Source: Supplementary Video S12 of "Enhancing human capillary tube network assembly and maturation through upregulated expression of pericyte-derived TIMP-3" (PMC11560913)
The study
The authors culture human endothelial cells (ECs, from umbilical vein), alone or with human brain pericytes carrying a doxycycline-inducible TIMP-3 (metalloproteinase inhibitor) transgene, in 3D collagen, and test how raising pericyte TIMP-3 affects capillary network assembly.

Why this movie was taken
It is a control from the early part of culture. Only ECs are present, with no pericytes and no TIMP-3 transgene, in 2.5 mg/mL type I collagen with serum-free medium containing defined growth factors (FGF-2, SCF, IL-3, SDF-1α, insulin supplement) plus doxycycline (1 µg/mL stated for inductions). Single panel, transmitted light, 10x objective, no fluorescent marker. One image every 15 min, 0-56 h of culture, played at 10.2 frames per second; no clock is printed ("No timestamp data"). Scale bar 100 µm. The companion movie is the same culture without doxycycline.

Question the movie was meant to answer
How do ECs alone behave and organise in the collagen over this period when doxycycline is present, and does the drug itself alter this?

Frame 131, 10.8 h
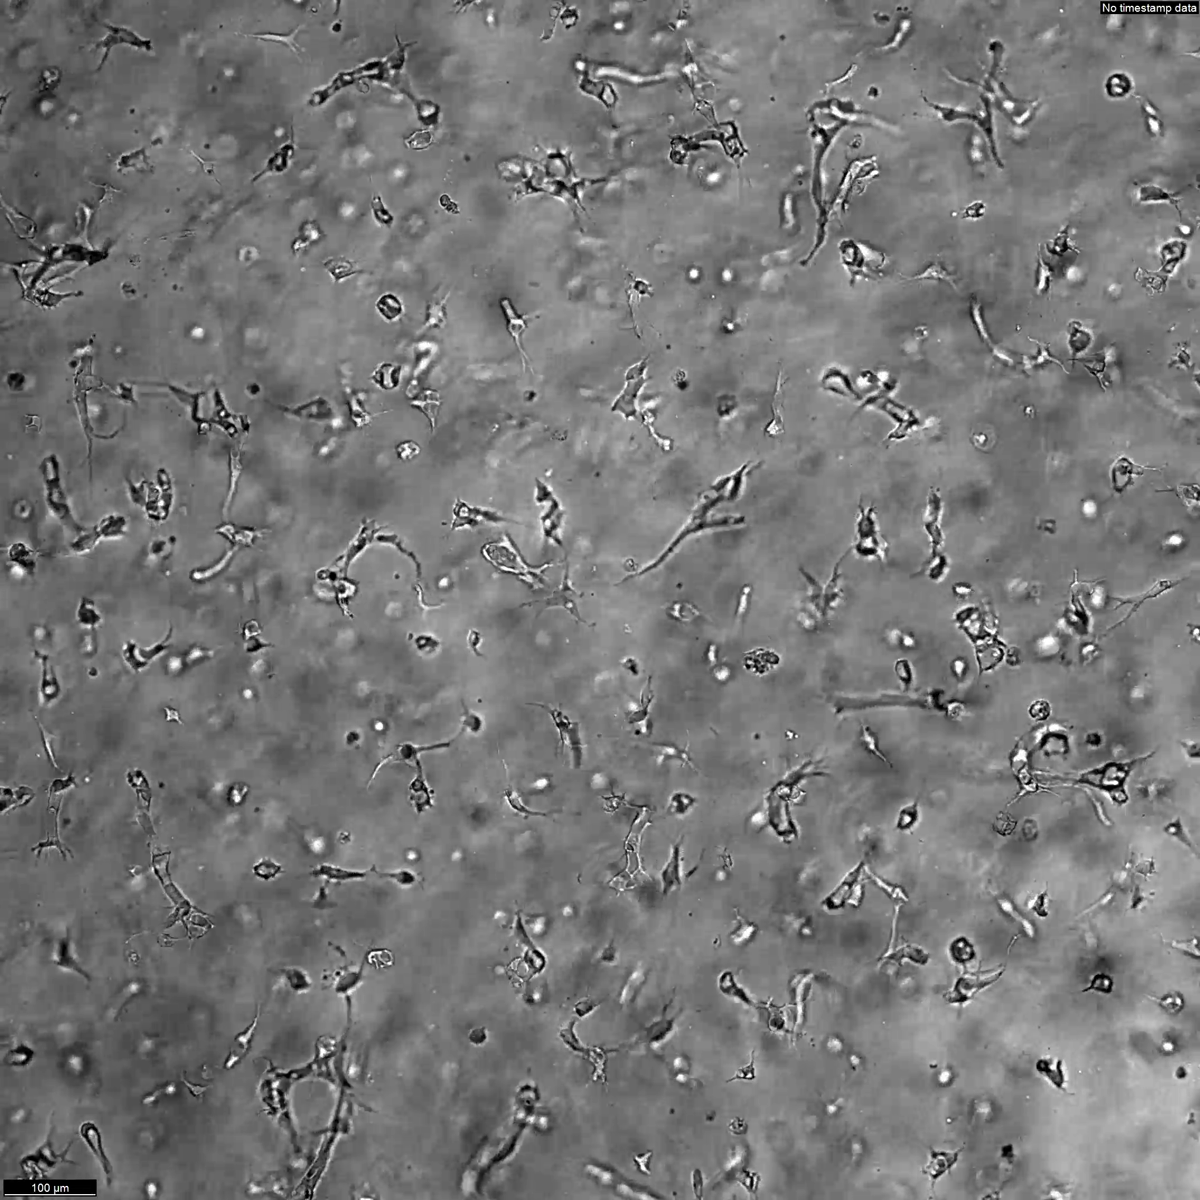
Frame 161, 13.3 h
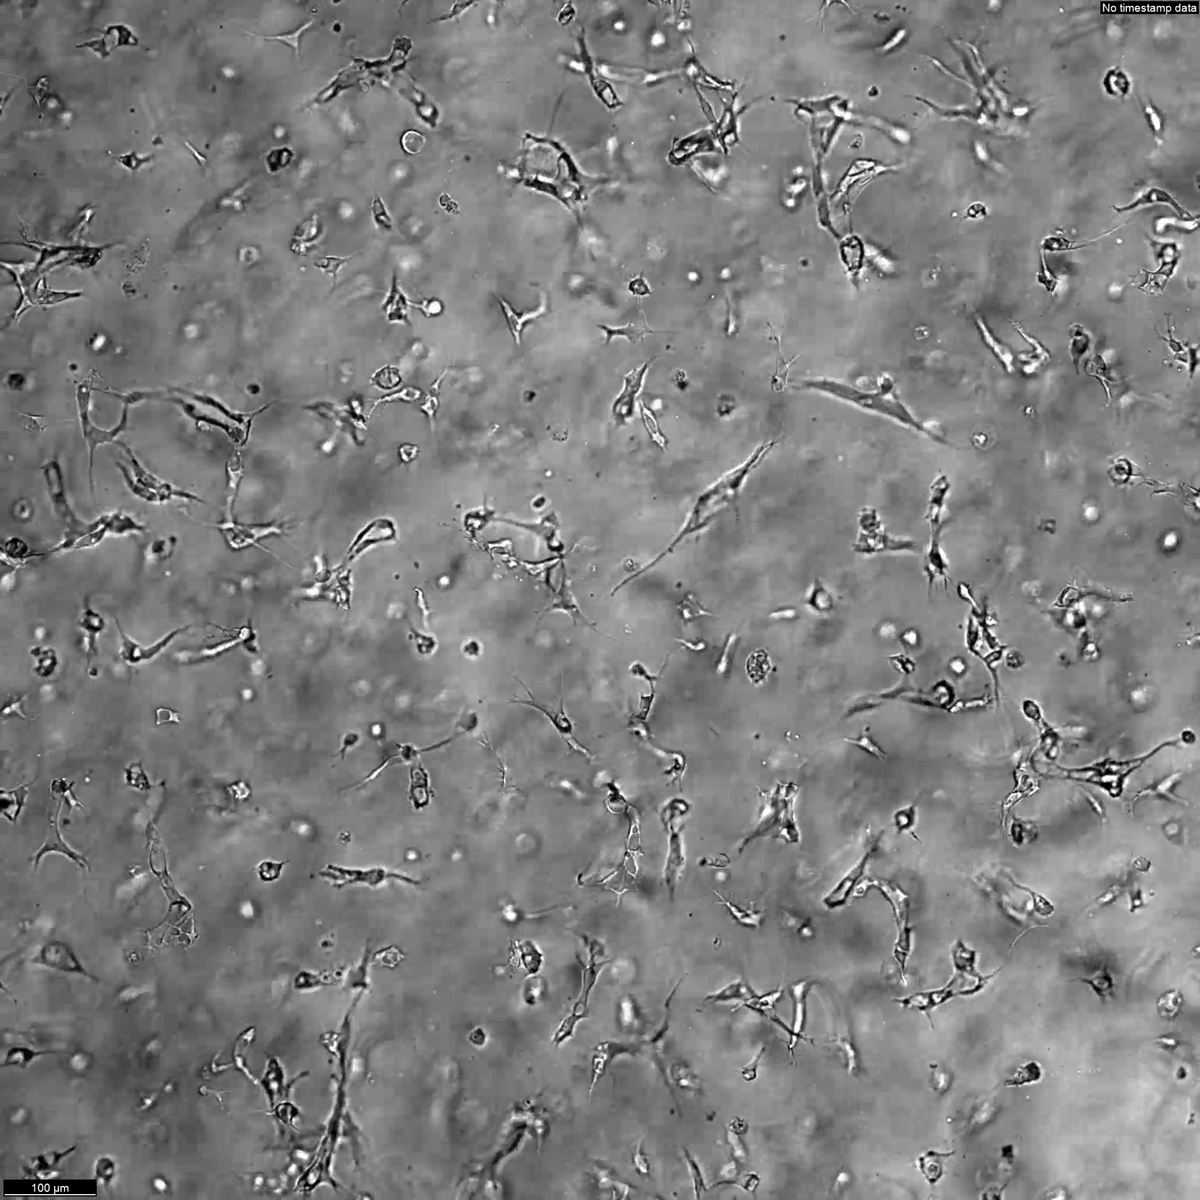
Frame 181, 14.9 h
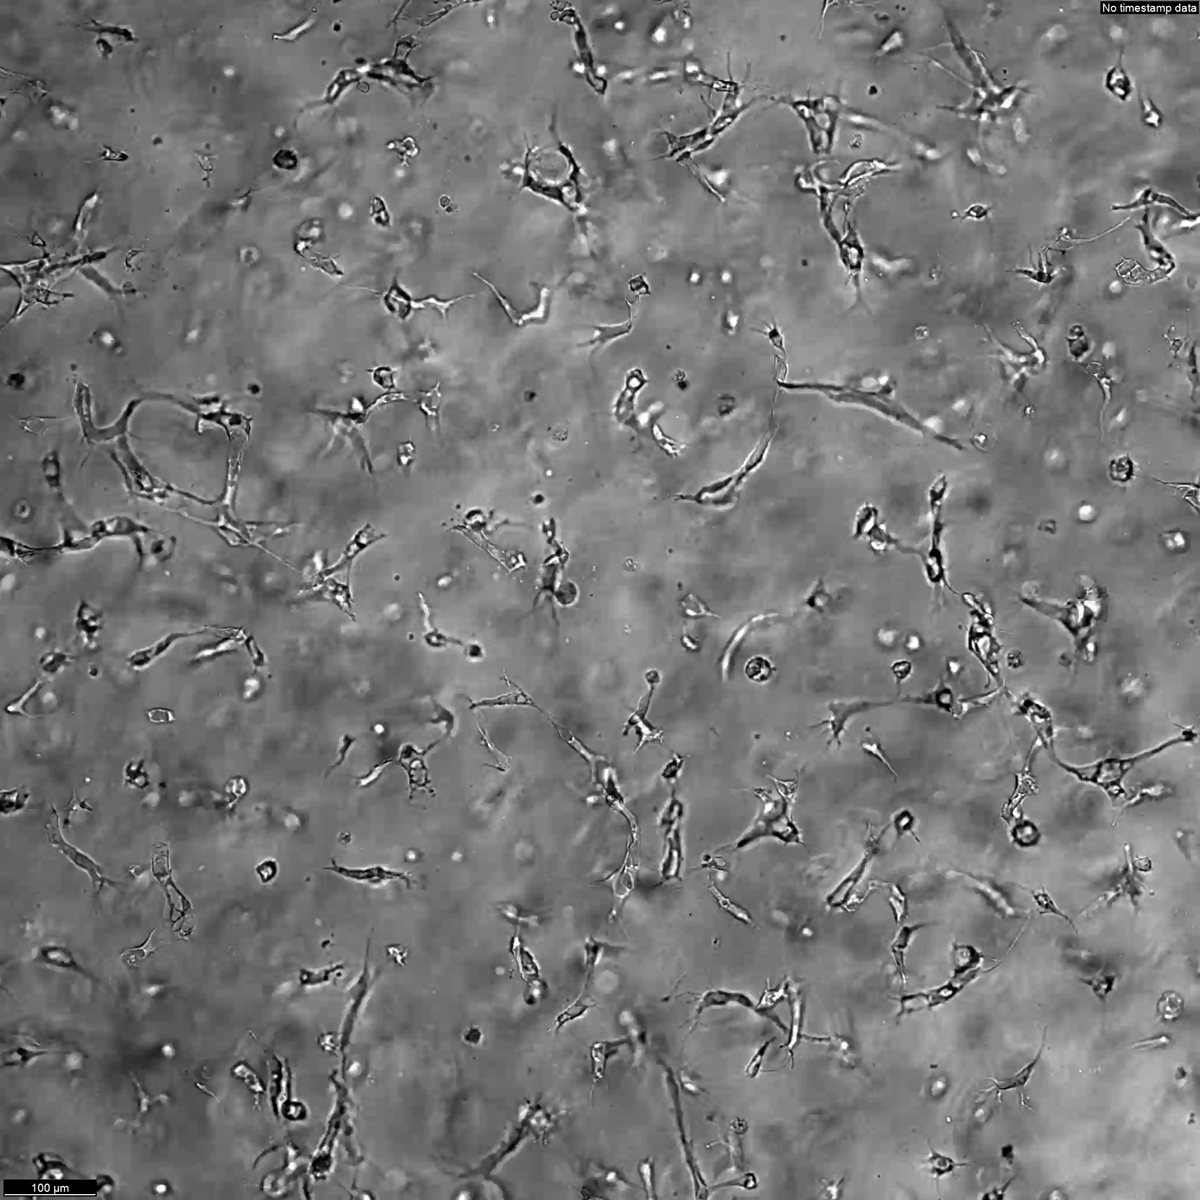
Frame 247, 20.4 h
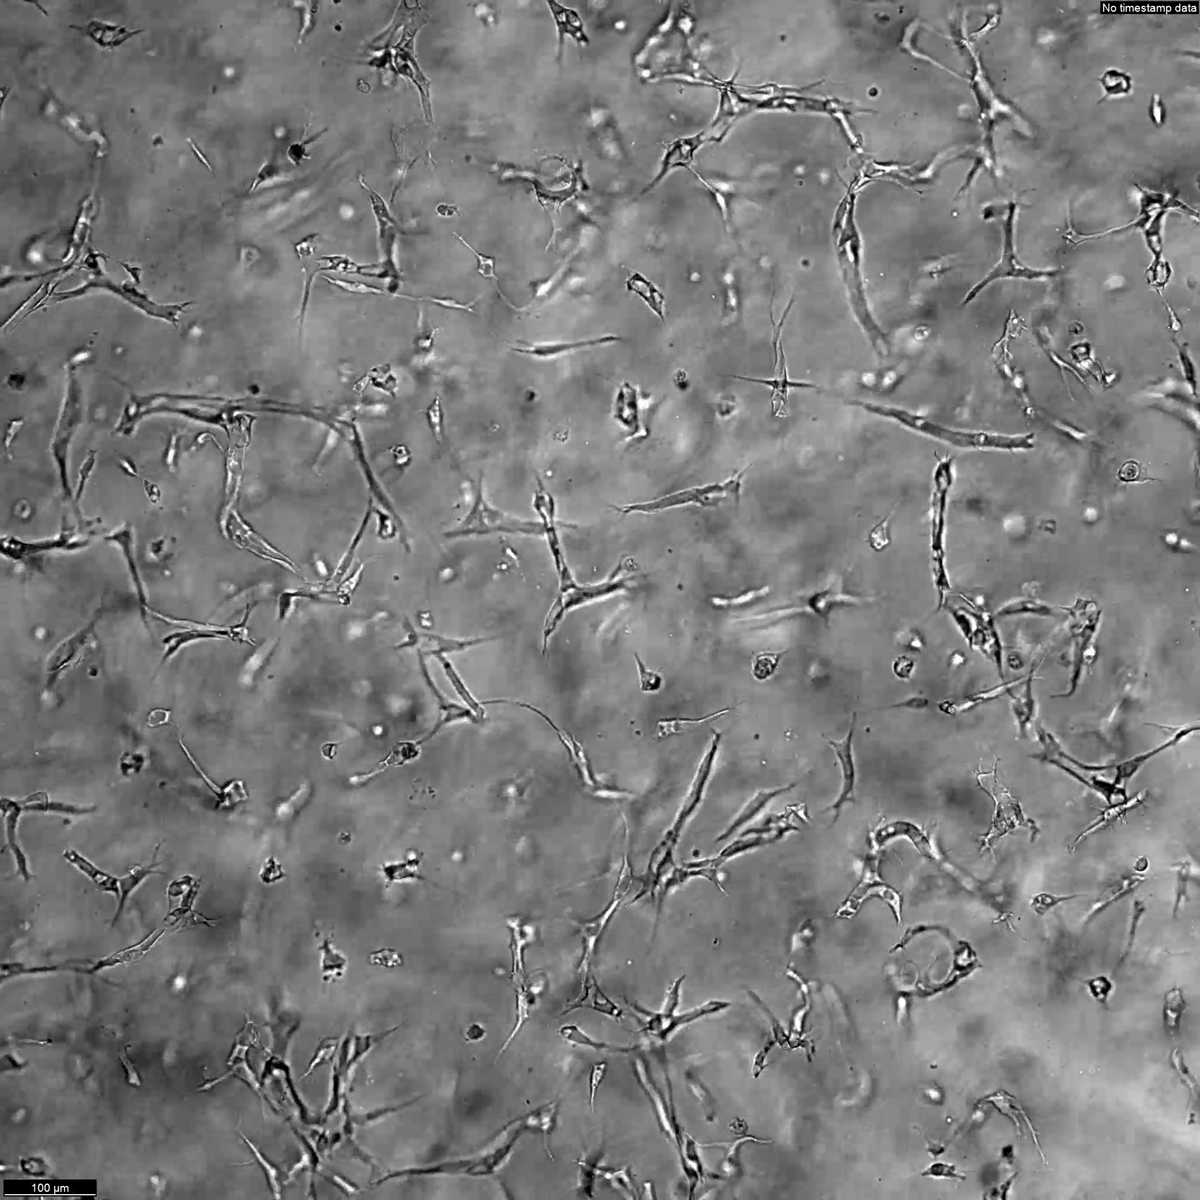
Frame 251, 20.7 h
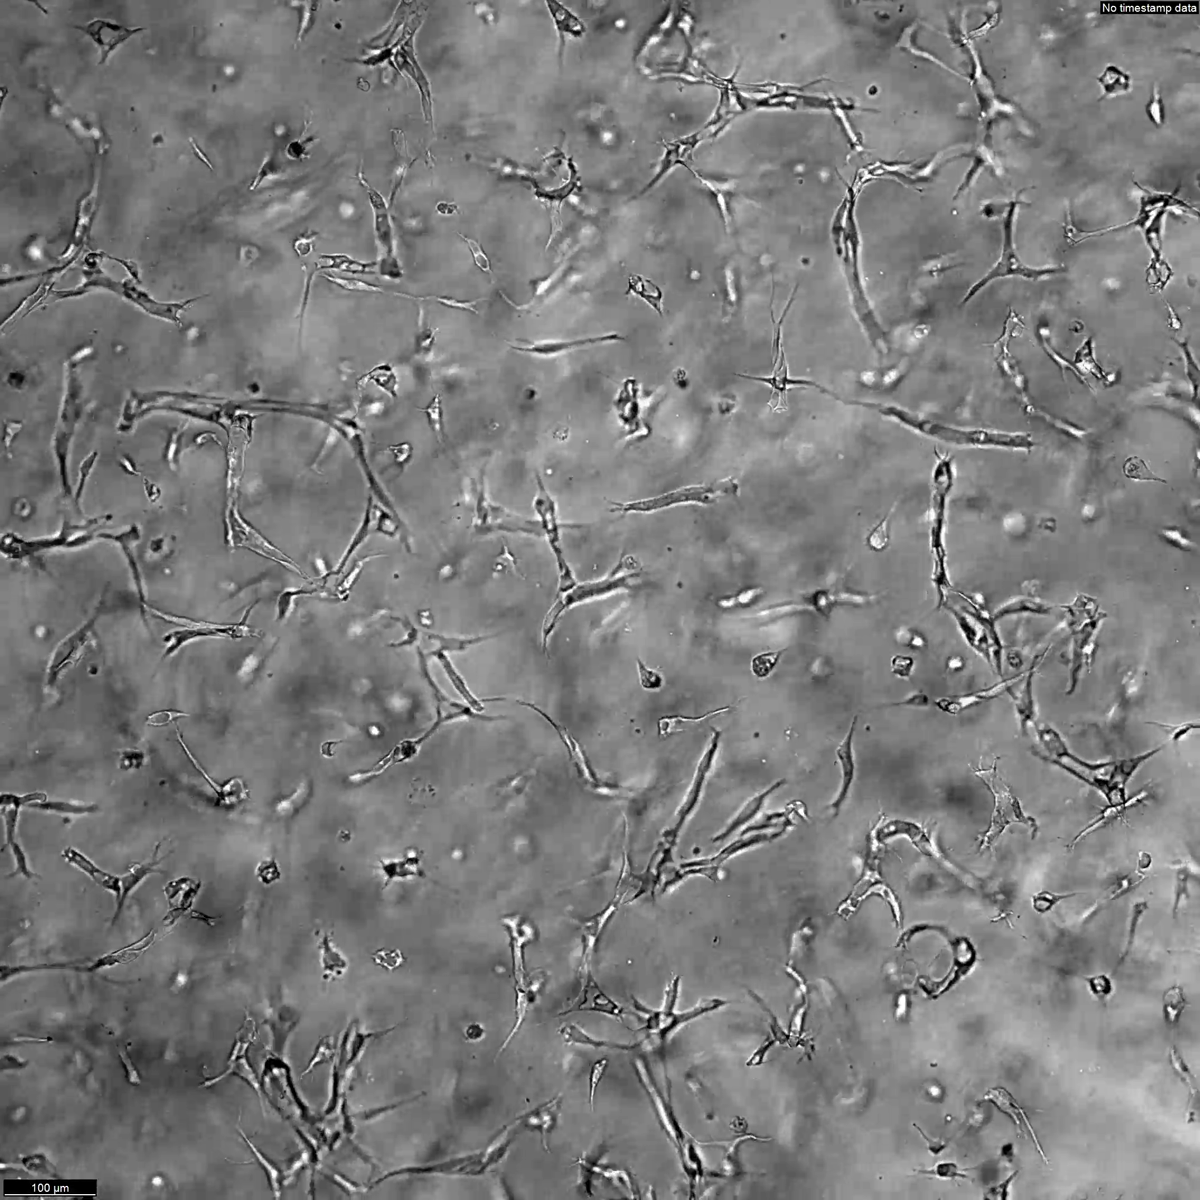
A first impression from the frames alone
One line in the gel is occupied again and again by an elongated EC for about 30 h before it becomes a network link. Frames: the broad ribbon-like extension (8-11 h), the narrowed cell of 12.8-17.6 h, the free spindle at 22-27 h, a compact dark cell at 28-33 h and the spindle that forms the T-shaped bridge (35-37 h) all lie on nearly the same line with nearly the same orientation. Occupants lengthen, shorten and slide along it instead of leaving in a new direction. By 41.6-43.6 h a cord joins the site to the main strand. The notes treated these as separate events. Inference: the first extension may have left a lasting path (a proteolysed tunnel or an aligned collagen bundle) that guided later movement and set where a cord formed. Tunnels cut by MT1-MMP and reused by ECs are known from other collagen cultures, but here the path itself is invisible and cell identity between sheets is assumed. The simplest alternative is a single cell shuttling with stable polarity.

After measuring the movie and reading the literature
A line reused twice, mainly by resident cells
One 100-micrometre line in the gel was filled by stretched endothelial cells in three bouts, but the later cells appear to come from bodies already sitting at its ends, the first cell left sideways, and the cord that formed later lies at a different angle.

What cannot be tested comes first: transmitted light shows no tunnel or fibre, so the proposed lasting path cannot be seen, and no protease inhibition was done. Cell identities are followed by eye.

The line is real. The stage is steady and the sequence unspliced. An orientation-matched trace shows three bouts on this one line, at about 8.4-14.9, 22.3-26.7 and 34-40 h, within about 10 px and mostly 15 degrees of each other. The first gap is not a true vacancy, since a tail remains; the second nearly is.

The cells explain much of it. A dark body sits at the right end from the start until about 22 h. The broad ribbon grows from that cluster towards a rounded cell at the left end. Its left half separates, turns about 90 degrees and leaves downward. So one of three occupants does leave, and a single shuttling cell is wrong. The dark cell left behind stretches along the line, slides left and compacts. A spindle then re-extends to the right from that body and is met by a stem from the lower strand. Identity through the compact phase is likely, not proven.

The claim that the line set where the cord formed fails. From about 40 h the link swings from -19 to -47 degrees, and the line stays empty from about 42.5 h. The cord later breaks.

Are used lines preferred in general? In this movie alone, not demonstrably: 8/46 refilled after 3 h truly empty, against 12% of parallel and 7% of pivoted lines. Pooled over three movies there is a modest excess: 23/146 against 4% of pivoted and 17/97 against 8% of parallel lines. That goes some way against my reading that nothing general is present. The excess is clearer when a cell body remains at an end (12/57 against 6% parallel) than when none does (5/40 against 10%), which favours resident cells. The strata overlap and were not compared directly, and against pivoted lines a small excess remains without an end body (6/52 against 3.5%).

The best account for this line is resident cells extending and retracting between fixed ends. A track is not excluded. Tunnels opened by ECs and used again are already described in this culture system (PMC9441561, opened). The source paper neither reports nor plots the event.

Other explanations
1. Lasting physical track (tunnel or aligned collagen), about 25%.
For: lateral match within about 10 px in this line; a second cell follows the first; pooled refilling after 3 h empty is 23/146 (16%) against 4% pivoted, CI 0.06-0.18, and 17/97 (18%) against 8% parallel, CI 0.00-0.19. After 5 h the pivoted excess remains (13/89, 15% against 6%, CI 0.01-0.17).
Against: after 5 h the parallel comparison is not significant (8/53, 15% against 9%, CI -0.06 to 0.18); this movie alone is not significant under strict criteria; most vacated lines, 123/146, do not refill within the 25 h window; the first cell abandons the line and the cord does not use it.
The deciding tests, labelled or reflectance collagen and MT1-MMP inhibition after the first extension, cannot be run on these data.

2. Chance crossing by unrelated cells, about 10%. For: random lines refill 3-6% of the time under the strict 3 h test, and this line was picked because it stood out. Against: continuity of the bodies in checks.

3. Drift, focus or splicing: excluded as the main cause. Out-of-focus tails may shorten or fake gaps.

4. One shuttling cell: rejected in its strict form, because the ribbon leaves while the dark cell remains.

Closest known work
PMC9441561 (opened, passages around 'tunnel'), a review from the same EC system: MT1-MMP proteolysis creates matrix-free vascular guidance tunnels during tubulogenesis, and once they exist ECs and tubes can migrate and remodel in them without MT1-MMP (citing Stratman 2009b). Same: ECs moving again in space that ECs have opened. Different: there it is tied to lumen and tube formation; here it is lone cells before a lumen is seen, with no tunnel visible.
What is left as new: only a refill rate for emptied lines in early culture, with cause unknown.
Not opened, search openings only: PMC8484481 (collagen fibres guide capillary regrowth in zebrafish); PMC6863948 (revascularization favours new sprouting over reuse of abandoned vessels); PMC10721650 (matrix plasticity alters EC outgrowth).

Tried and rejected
Column-contrast occupancy: read everything as occupied. First orientation maps: no output, then threshold too low; replaced in a check and validated on the visible bouts in a check. Loose vacancy gave a 2.4 to 5-fold excess over parallel lines; not relied on, because up to 0.4 can be the same cell still there, as in this line's own first gap. Under a 0.25 / 4 h criterion the main movie gave 7/68 (10%) against 11.5% for parallel lines, that is, no excess. Lower-block cord angles of a check merged neighbours and are unused.

